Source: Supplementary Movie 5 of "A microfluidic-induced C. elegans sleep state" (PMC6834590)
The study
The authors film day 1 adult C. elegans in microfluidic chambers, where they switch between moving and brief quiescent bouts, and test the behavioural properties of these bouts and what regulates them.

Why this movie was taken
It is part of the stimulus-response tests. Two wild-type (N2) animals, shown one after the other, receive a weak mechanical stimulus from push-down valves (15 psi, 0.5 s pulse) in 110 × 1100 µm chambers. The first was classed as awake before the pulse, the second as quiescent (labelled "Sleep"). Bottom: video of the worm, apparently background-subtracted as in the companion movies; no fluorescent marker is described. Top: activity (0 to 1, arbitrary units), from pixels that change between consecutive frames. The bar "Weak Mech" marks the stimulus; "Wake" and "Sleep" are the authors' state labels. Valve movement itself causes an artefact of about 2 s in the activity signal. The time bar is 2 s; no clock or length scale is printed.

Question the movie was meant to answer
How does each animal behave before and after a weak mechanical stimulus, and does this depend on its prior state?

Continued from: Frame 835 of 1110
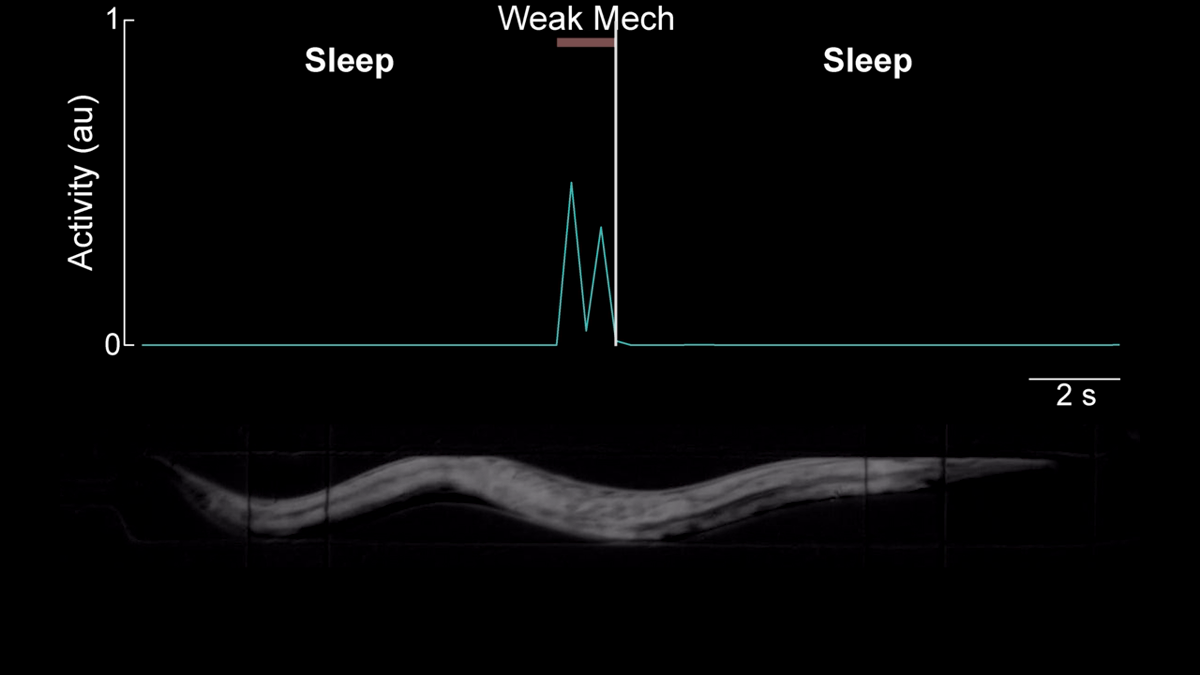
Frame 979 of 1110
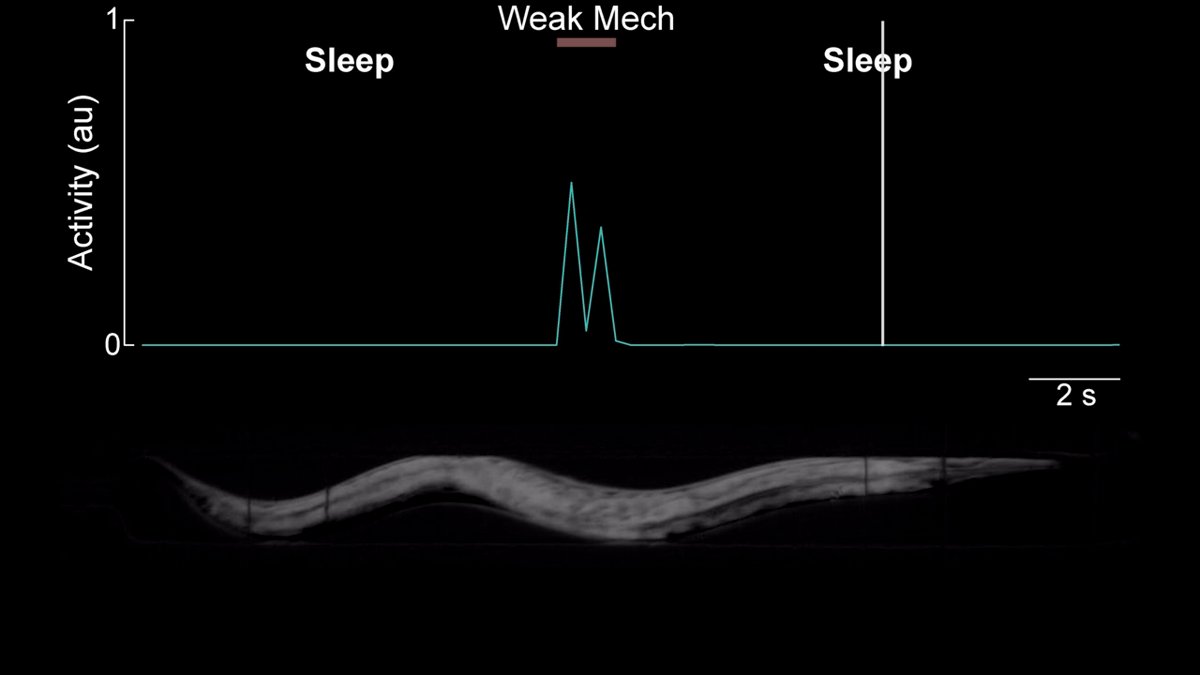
The second worm stays quiescent for another 5.9 s, to about 7.2 s after pulse onset, so a delayed awakening now looks unlikely within this record. Its bends, internal tissues and both ends hold their positions, and activity stays essentially at zero well beyond the artefact window. At the same delay, the awake animal was still sending waves along its body.

The weak input therefore neither triggers a quick escape nor builds up into slower arousal, such as head swings before crawling. This supports a raised arousal threshold, as expected of sleep rather than a simple pause, with sleep-promoting neurons such as RIS probably keeping the locomotor circuit suppressed. The movie cannot show whether touch signals were blocked or arrived without reaching the muscles. Nor does it show that this animal can be woken: that needs a stronger stimulus or spontaneous waking, and one animal per state cannot exclude individual differences.

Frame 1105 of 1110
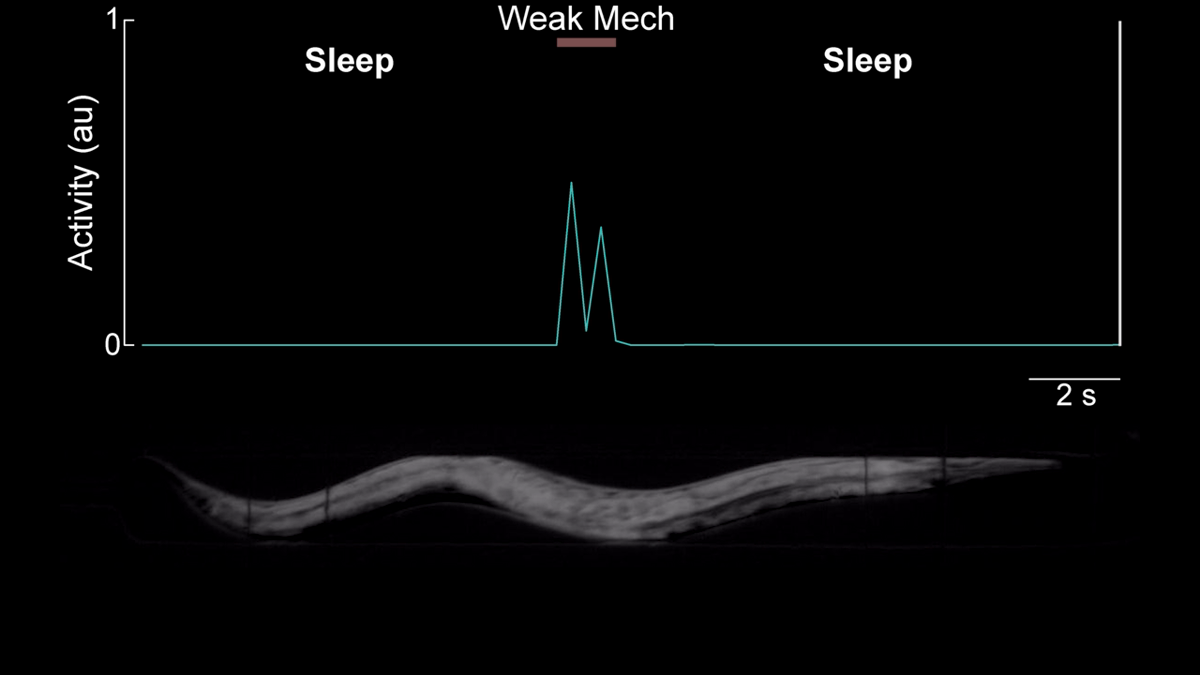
The second worm remains quiescent to the end of its record, about 12.3 s after pulse onset, so the weak stimulus neither woke it promptly nor ended the bout later. Over these last 5.2 s its bends, both body tips and internal tissues hold their positions and activity stays essentially at zero, implying that the muscles still receive no visible changing drive. By the same delay, the awake animal had crawled, pushed against the barrier and reversed.

Across roughly 21 s, the only activity peaks coincide with valve action, so quiescence here looks like a stable state that outlasts a mild touch. Sustained inhibition from sleep-promoting neurons such as RIS probably maintains it, though no neural activity was recorded.

The pair fits state-dependent responsiveness, but the awake worm was already moving, so part of its later vigour may be ongoing wake behaviour. Without a waking event, this clip alone cannot demonstrate that the second worm's immobility is reversible, a defining property of sleep.

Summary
In C. elegans, alternating dorsal and ventral muscle contractions bend the body. Command circuits choose forward or backward waves, and sleep-promoting neurons can suppress both.

The awake worm spent about 9 s before the pulse in a hairpin turn, first folding and swinging its head, then slowly threading its body through, at activity mostly 0.2–0.4. Within about a third of a second of the chamber being pressed it threaded about three times faster. By about 1 s after onset its posture had changed greatly, and it then left the fold and sent waves from head to tail. Much of each wave slipped. Its head reached the chamber end after about 5 s. The worm then pushed against the barrier, gaining and losing ground, until a probable reversal at 11–12 s, with faster waves and activity above 0.8.

The quiescent worm held its bends with activity at zero for about 9 s before the pulse. The valve nudged its body slightly sideways and let it spring back, but it made no visible response of its own during the pulse or the next 12 s. Its two short activity peaks coincide with valve action, so its locomotor circuit apparently stayed silent.

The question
Partly answered. The awake worm moved slowly before the weak pulse and vigorously afterwards (frames 139, 250, 283 and 298), with activity still raised beyond the 2 s artefact. The quiescent worm was immobile before and after it and was only passively displaced during it (frames 715, 811, 835, 979 and 1105), and the bends in frames 577 and 1105 nearly match. The behaviour therefore differs with prior state, as expected if quiescence raises the arousal threshold.

One animal per state cannot establish that dependence; the study's group data support it, with fewer than 40% of quiescent animals waking to the weak pulse against more than 75% awake afterwards in the other conditions. The awake worm was already moving and finishing a turn, and later met the barrier, so not all its vigour can be credited to the pulse. If it was picked by the study's rule of below-average activity beforehand, some later rise would also be expected by chance. The second worm never wakes, so reversibility is not shown here, although a quiescent animal does start moving after the strong pulse in the companion Supplementary Movie 4.

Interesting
First, the quiescent worm keeps alternating bends for about 21 s, even after the valve has nudged it. This could mean sustained muscle tone, or passive holding by body stiffness and walls. In other work, activating RIS freezes posture while muscle tone is kept (PMC6736843), which favours tone. I am confident of the posture, not its cause. Muscle calcium imaging, optogenetic muscle relaxation and wider chambers could separate these.

Second, the awake worm repeatedly drives forward against the barrier for about 6 s before apparently reversing. Nose-touch input may need to accumulate, or wakeful forward drive may mask it; a spontaneous reversal is also possible. I am moderately sure of the reversal, since wave and body move backward together, but images come only three times a second; I am unsure of its trigger. Longer chambers, ASH, FLP or OLQ ablation and AVA calcium imaging would test this.

Third, the awake worm speeds up forward after the pulse instead of reversing. Posterior touch input through PLM and PVC may dominate, or the turn may simply have ended, and its fold also shifted while the valve was down. The tight timing favours the pulse, but my confidence in a touch cause is only moderate. Sham pulses, mec-4 mutants and pulses aimed at head or tail could distinguish them.

